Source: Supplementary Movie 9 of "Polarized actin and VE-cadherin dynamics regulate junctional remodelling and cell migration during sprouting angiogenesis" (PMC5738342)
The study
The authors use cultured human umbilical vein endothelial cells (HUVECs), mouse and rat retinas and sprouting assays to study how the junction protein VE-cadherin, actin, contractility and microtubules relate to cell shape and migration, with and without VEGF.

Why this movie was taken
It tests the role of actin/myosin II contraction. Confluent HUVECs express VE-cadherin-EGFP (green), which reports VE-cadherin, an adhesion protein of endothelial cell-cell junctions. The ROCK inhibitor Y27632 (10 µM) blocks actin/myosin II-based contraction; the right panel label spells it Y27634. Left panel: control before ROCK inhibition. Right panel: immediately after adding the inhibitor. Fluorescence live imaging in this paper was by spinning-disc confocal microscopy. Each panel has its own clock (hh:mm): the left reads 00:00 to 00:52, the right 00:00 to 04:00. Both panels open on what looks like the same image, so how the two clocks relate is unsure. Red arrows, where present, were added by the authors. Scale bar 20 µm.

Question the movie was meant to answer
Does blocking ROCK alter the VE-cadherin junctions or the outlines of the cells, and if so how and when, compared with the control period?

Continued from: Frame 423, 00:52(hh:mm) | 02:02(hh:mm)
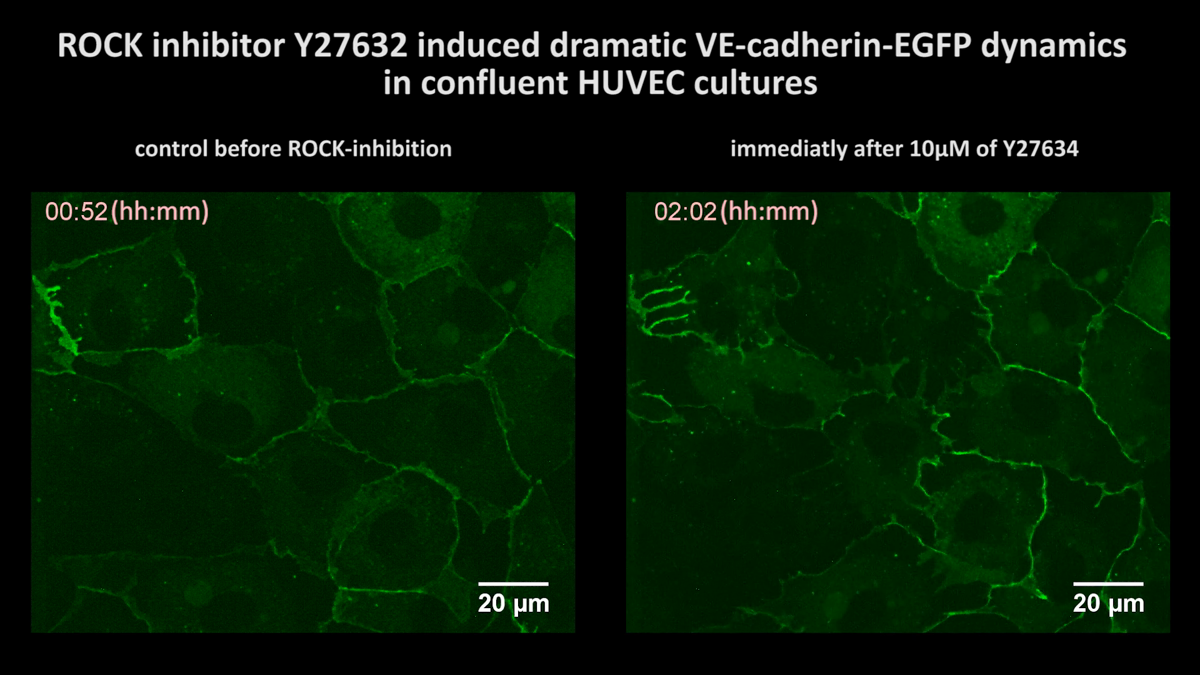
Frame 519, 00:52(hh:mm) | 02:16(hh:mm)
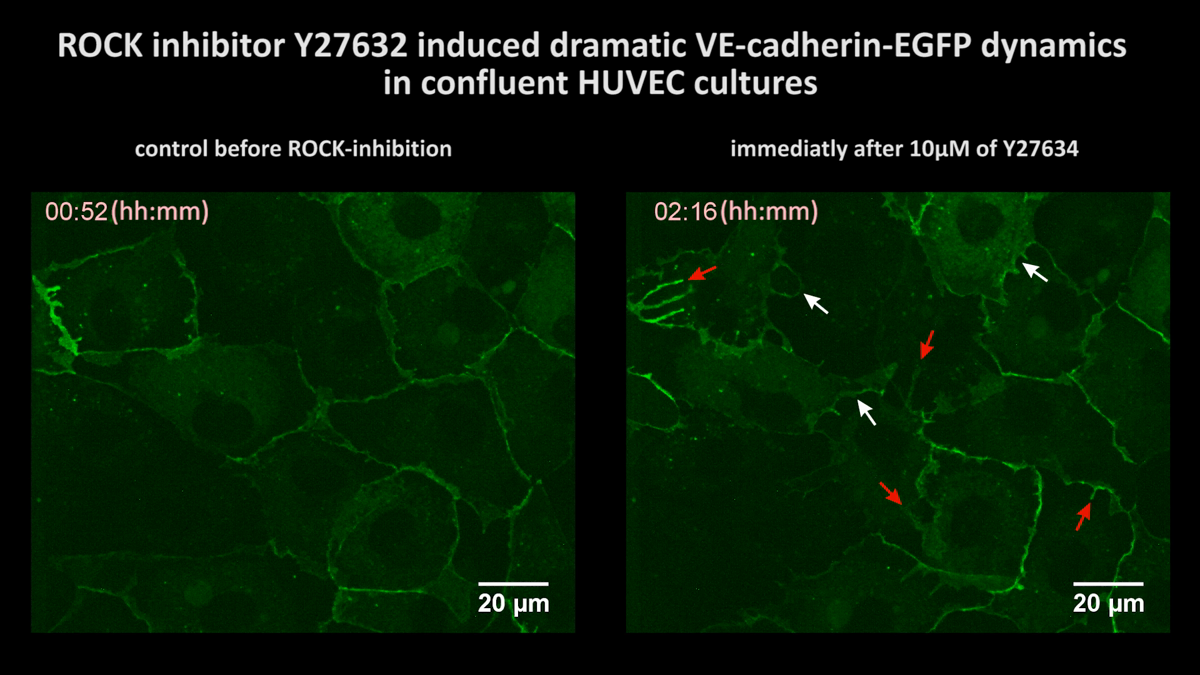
The cells keep reshaping their contacts in opposite directions, gathering VE-cadherin into lines in some places and drawing it into folds or ragged edges elsewhere. By 02:16 the round cell is squarer, with a straighter, continuous right border, and the fringe along its base has become a long line carrying small spikes. The zigzag pieces at the central corner shorten and meet the left end of its upper border. This again shows that lines can form with ROCK inhibited.

Meanwhile, the top cell's lower edge loses its bright line and becomes spiky. The elongated cell's broad lobe narrows to a point, and the upper-left fingers bend into longer arcs.

The authors' red arrows mark what their movie description calls VE-cadherin invaginations: the upper-left fingers, thin strands near the central corner and the round cell, and a short spur under the border to its right. On that reading one cell's contact folds into the other and carries VE-cadherin inward, which slack, bending strands fit better than taut tethers would. The white arrows lie on bowed or scalloped edges and probably mark the curved outlines the authors also describe. Membrane is unlabelled, so fold and protrusion from the neighbour look alike here. Neighbours still share contacts.

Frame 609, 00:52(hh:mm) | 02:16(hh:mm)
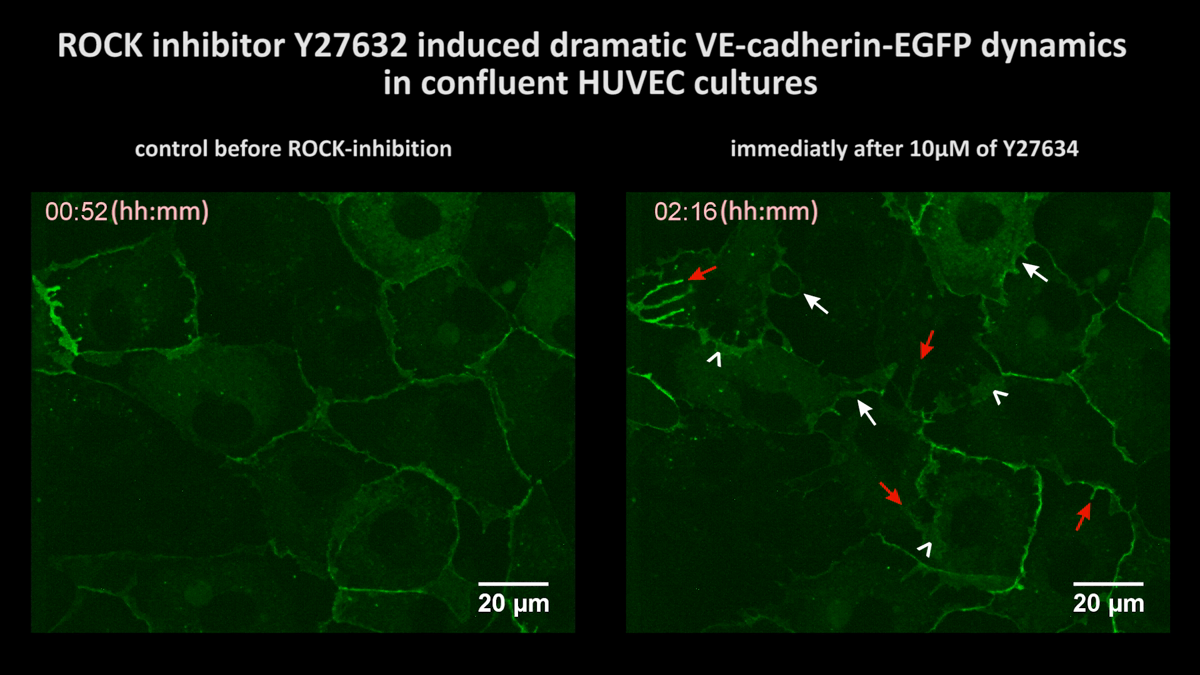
The cells do not change here: the movie is held at 02:16 while the authors add three open arrowheads, so no time passes for the biology.

The arrowheads point to a third kind of contact, where VE-cadherin is spread as a broad, dim sheet or patch rather than drawn into a line or strand. One lies along the upper-left cell's lower edge, one beside the left end of the line above the large central cell, and one at the round cell's lower-left side. In other endothelial work, such plaques form where an Arp2/3-driven lamellipodium slides over its neighbour and VE-cadherin clusters across the overlap. If that holds here, protrusion is still seeding adhesion with ROCK inhibited, alongside strands and ragged edges in the same cells. That would fit weakened contraction leaving overlaps slow to condense, but control corners also carried patches, and a single still cannot show their lifetime.

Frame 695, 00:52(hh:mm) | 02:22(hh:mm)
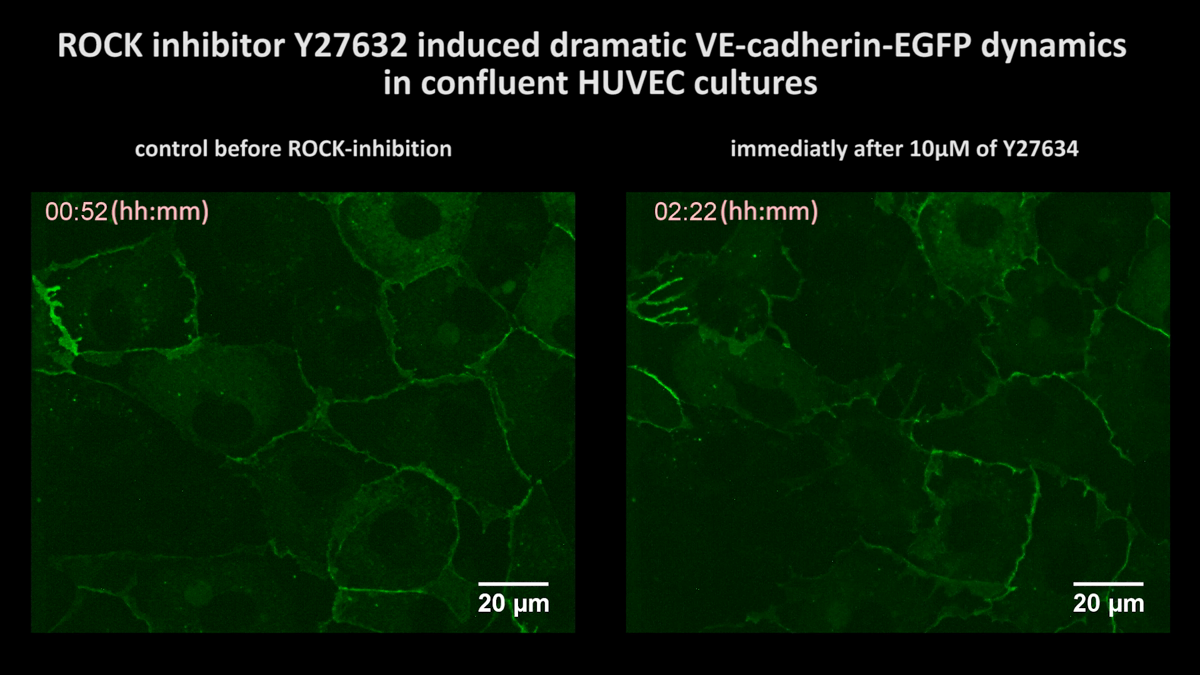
The cells show that VE-cadherin plaques can still be gathered into line junctions with ROCK inhibited. Within these six minutes, the dim patch marked beside the large central cell's upper border shrinks to a small node. A thin, spiky VE-cadherin line now runs through it, joining the central corner to the border on its right. The overlapping membranes probably drew back while adhesion clustered along the remaining contact, through residual myosin activity or adhesion clustering itself, though neither is imaged.

The other two marked plaques persist, and the one below the upper-left cell becomes more compact, so contacts mature unequally. That cell's looped right edge gives way to a jagged, angular line, and the elongated cell's curved lower edge flattens into a spiked one, while the upper-right cell's left border becomes more broken. The straight strand above the central corner and the upper-left fingers remain, making these strands longer-lived than the loop. Contacts therefore turn over locally within minutes without settling, while the sheet stays joined.

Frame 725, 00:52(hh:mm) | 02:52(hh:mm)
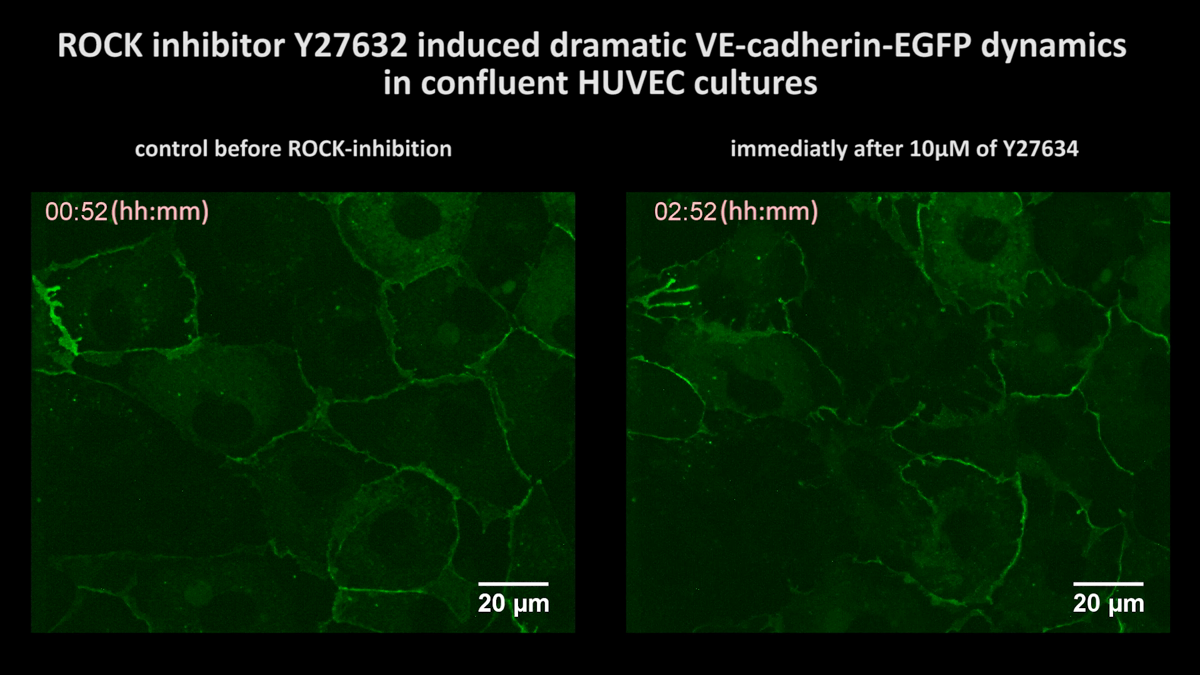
The cells keep interconverting their contact types, and some lines formed under the inhibitor prove short-lived. The thin line above the large central cell, new at 02:22, breaks up by about 02:36. Its middle spreads into a dim, fringed VE-cadherin sheet that persists to 02:52, probably where membrane again slides over a neighbour, while a short, bright stretch remains at the central corner.

The reverse happens next door. The elongated cell's spiky lobe withdraws after 02:28, and by 02:36 a thin line runs from the upper-left cell's lower corner along that edge, which then rounds. A smoother line also gathers along the upper-right cell's lower and right sides. The round cell domes by 02:36, then regains a pointed upper-left corner while its right border bows out, so outlines follow the contacts.

The upper-left fingers do not shorten but draw together, four becoming three that share a stem and reach a little further inward, while the plaque below that cell spreads along more of the edge. Below it, a neighbour with a smooth, continuous VE-cadherin front advances on the elongated cell. Protrusion, withdrawal and clustering therefore continue side by side, and not every border is destabilised by weakened contraction.

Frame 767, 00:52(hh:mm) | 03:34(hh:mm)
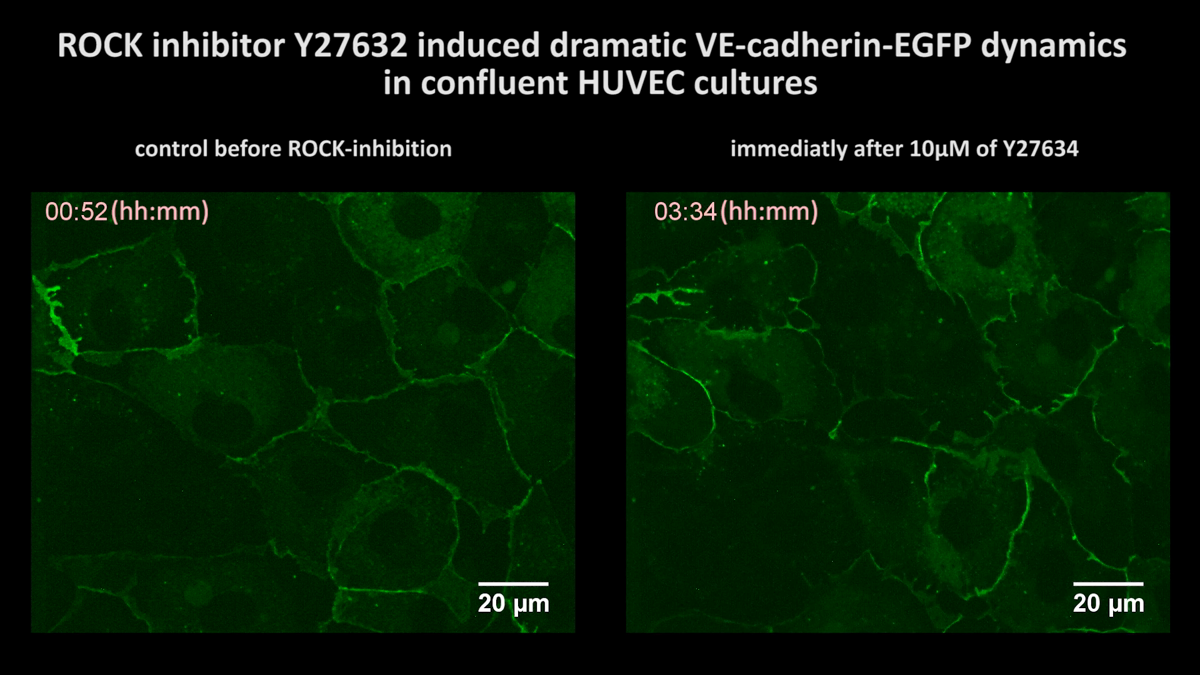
The cells are again turning one contact type into another, and here the large central cell's outline probably changes with them. At 02:52 a short VE-cadherin stretch at the central corner and the round cell's upper border run separately. They close into a loop by 03:06, flatten together by 03:20, and by 03:28 form one straight, bright line. The large central cell's narrow left end was probably squeezed or withdrawn between its neighbours. The right end of that line opens into a broad VE-cadherin sheet by 03:34, probably an overlap, while the round cell tapers downward.

The plaque below the upper-left cell narrows between 03:20 and 03:34 into a bright, serrated band without vanishing, over an hour after it was marked, so such overlaps can partly condense late under the inhibitor. The fingers beside it fuse into one thick strand with a forked tip. Conversely, the upper-right cell's smooth lower-right line becomes toothed.

Amid this, the smooth front of the neighbour pressing on the elongated cell stays continuous. From other work, ROCK inhibition in HUVECs leaves linear and plaque-forming segments along the same junctions (PMC13137838), which would fit this contrast. Overall the sheet changes no faster here than the control did.

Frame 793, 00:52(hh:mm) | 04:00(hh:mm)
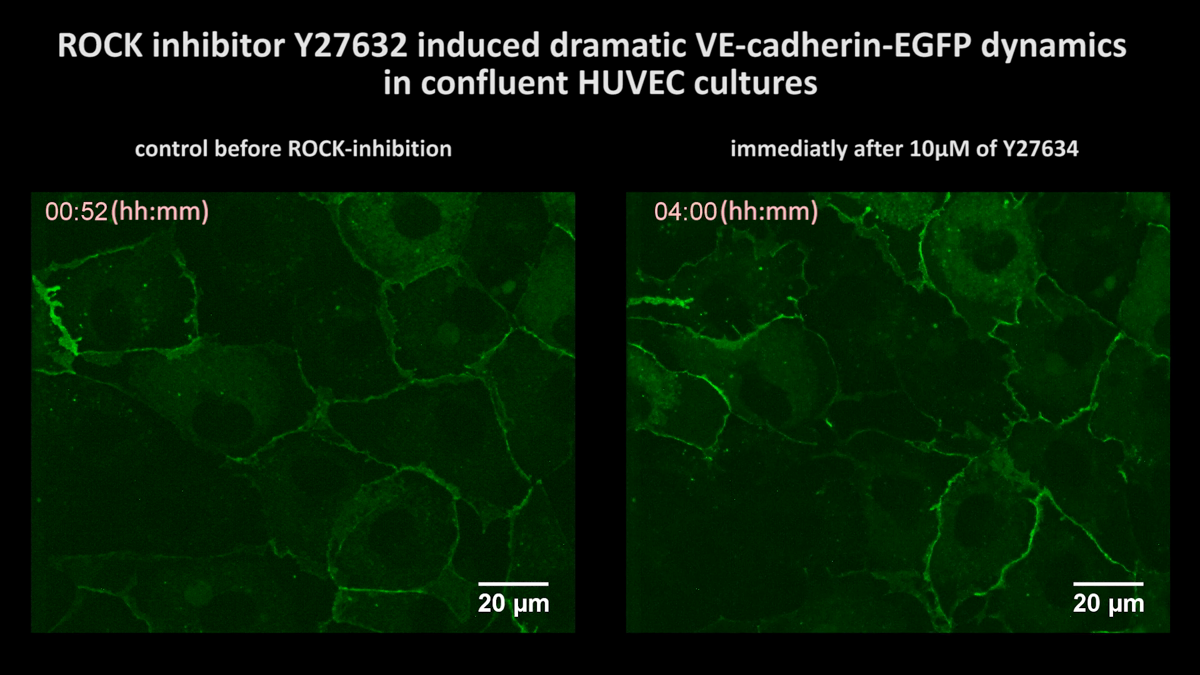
The cells are still rebuilding contacts about three hours into probable ROCK inhibition, without returning to steady polygons. The line at the central corner, formed by 03:28, thins and splits into a small loop at its left end by 03:56, but it remains continuous to the round cell's corner at 04:00, so it has lasted over half an hour. Meanwhile VE-cadherin fills the round cell's left border, making it a continuous line by about 03:48. The plaque above that cell contracts toward its top corner but stays fringed, probably a still-condensing overlap. The upper-left cell's lower edge smooths into an arc over the elongated cell, keeping a small wedge of the old plaque; its upper and right edges grow pointed lobes, and its forked strand becomes a single rod.

Overall, after the likely addition near 00:52, adhesion persists, but lines, plaques and folds interconvert and outlines shift with them, while a few borders stay smooth. This fits weakened contraction leaving protrusion and VE-cadherin clustering poorly restrained at some segments more than others. The control also remodelled, however, and lasted only 52 minutes in the same field, so later changes lack a time-matched comparison, and neither actin nor myosin was imaged.

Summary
Endothelial cells hold their sheet together with VE-cadherin contacts, while protrusion and actomyosin pull continually reshape them. From 00:00 to 00:52, control cells already remodelled: an interrupted central contact consolidated, later bowed and left a corner patch, and the triangular cell rounded, but most cells stayed broad polygons. The right panel repeats this period image for image, so the inhibitor probably acts from about 00:52 to 00:54, although its label suggests 00:00.

By 01:02 little exceeded control remodelling. Between 01:02 and 01:20 a spiky veil, VE-cadherin sheets and comb-like fingers grew, and by 01:40 outlines were curved, lobed and losing their polygonal form. From then to 04:00, lines, plaques and folds interconverted: a line formed by 02:22 broke up by 02:36, another formed by 03:28 and was thinned but present at 04:00, and a plaque marked at 02:16 only partly condensed. Neighbours stayed joined. This fits weakened pull with continuing protrusion and VE-cadherin clustering, but actin, myosin and membrane were unlabelled.

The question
Partly. After probable ROCK inhibition, junctions changed first: 01:02 to 01:20 shows sheets and fingers growing. Outlines followed, clearly by 01:40, becoming curved, lobed or tapered and shifting to 04:00. Compared with the control, the long fingers and curved outlines are the clearest differences; the authors call the marked fingers and strands VE-cadherin invaginations. Other differences are modest. Free VE-cadherin spurs per junction length stayed roughly within the control's range. Over ten-minute steps the junction pattern changed somewhat more from 01:42 to 02:16 than in the control (median correlation 0.24 against 0.33, with overlapping ranges), then no more than in the control around 02:52 to 03:36. VE-cadherin contacts were reorganised rather than abolished. The cause is less certain: one field is shown, addition time is inferred, the control is much shorter, and there is no vehicle or washout. Contraction itself was not measured.

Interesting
First, neighbouring borders responded differently. The round cell's right border and the front of the cell pressing on the elongated cell stayed continuous lines while other contacts became plaques or spikes. Other HUVECs at the same dose also showed linear and plaque-forming segments along the same junctions, with junctional actin at the linear ones (PMC13137838). I am confident of the contrast here but not its cause; imaging actin and VE-cadherin together would test it.

Second, the upper-left cell's thick band became long fingers by 01:40, which curved, then fused into a single rod by 04:00. They are probably inward folds of the contact, as the authors' label implies, but protrusions from the neighbour would look similar. Differently labelled neighbours, electron microscopy and laser cutting could distinguish these.

Third, contacts differed greatly in lifetime: the 02:22 line broke up within about 14 minutes, the 03:28 line lasted at least 32, and part of one marked plaque lasted over 100. Local protrusion or VE-cadherin turnover may set lifetime. I am confident of the difference but not its cause; membrane and Arp2/3 imaging, photobleaching recovery and Arp2/3 inhibition would test it. Blebbistatin would be a poor substitute, since it also suppresses local lamellipodia in HUVECs (PMC4320108).

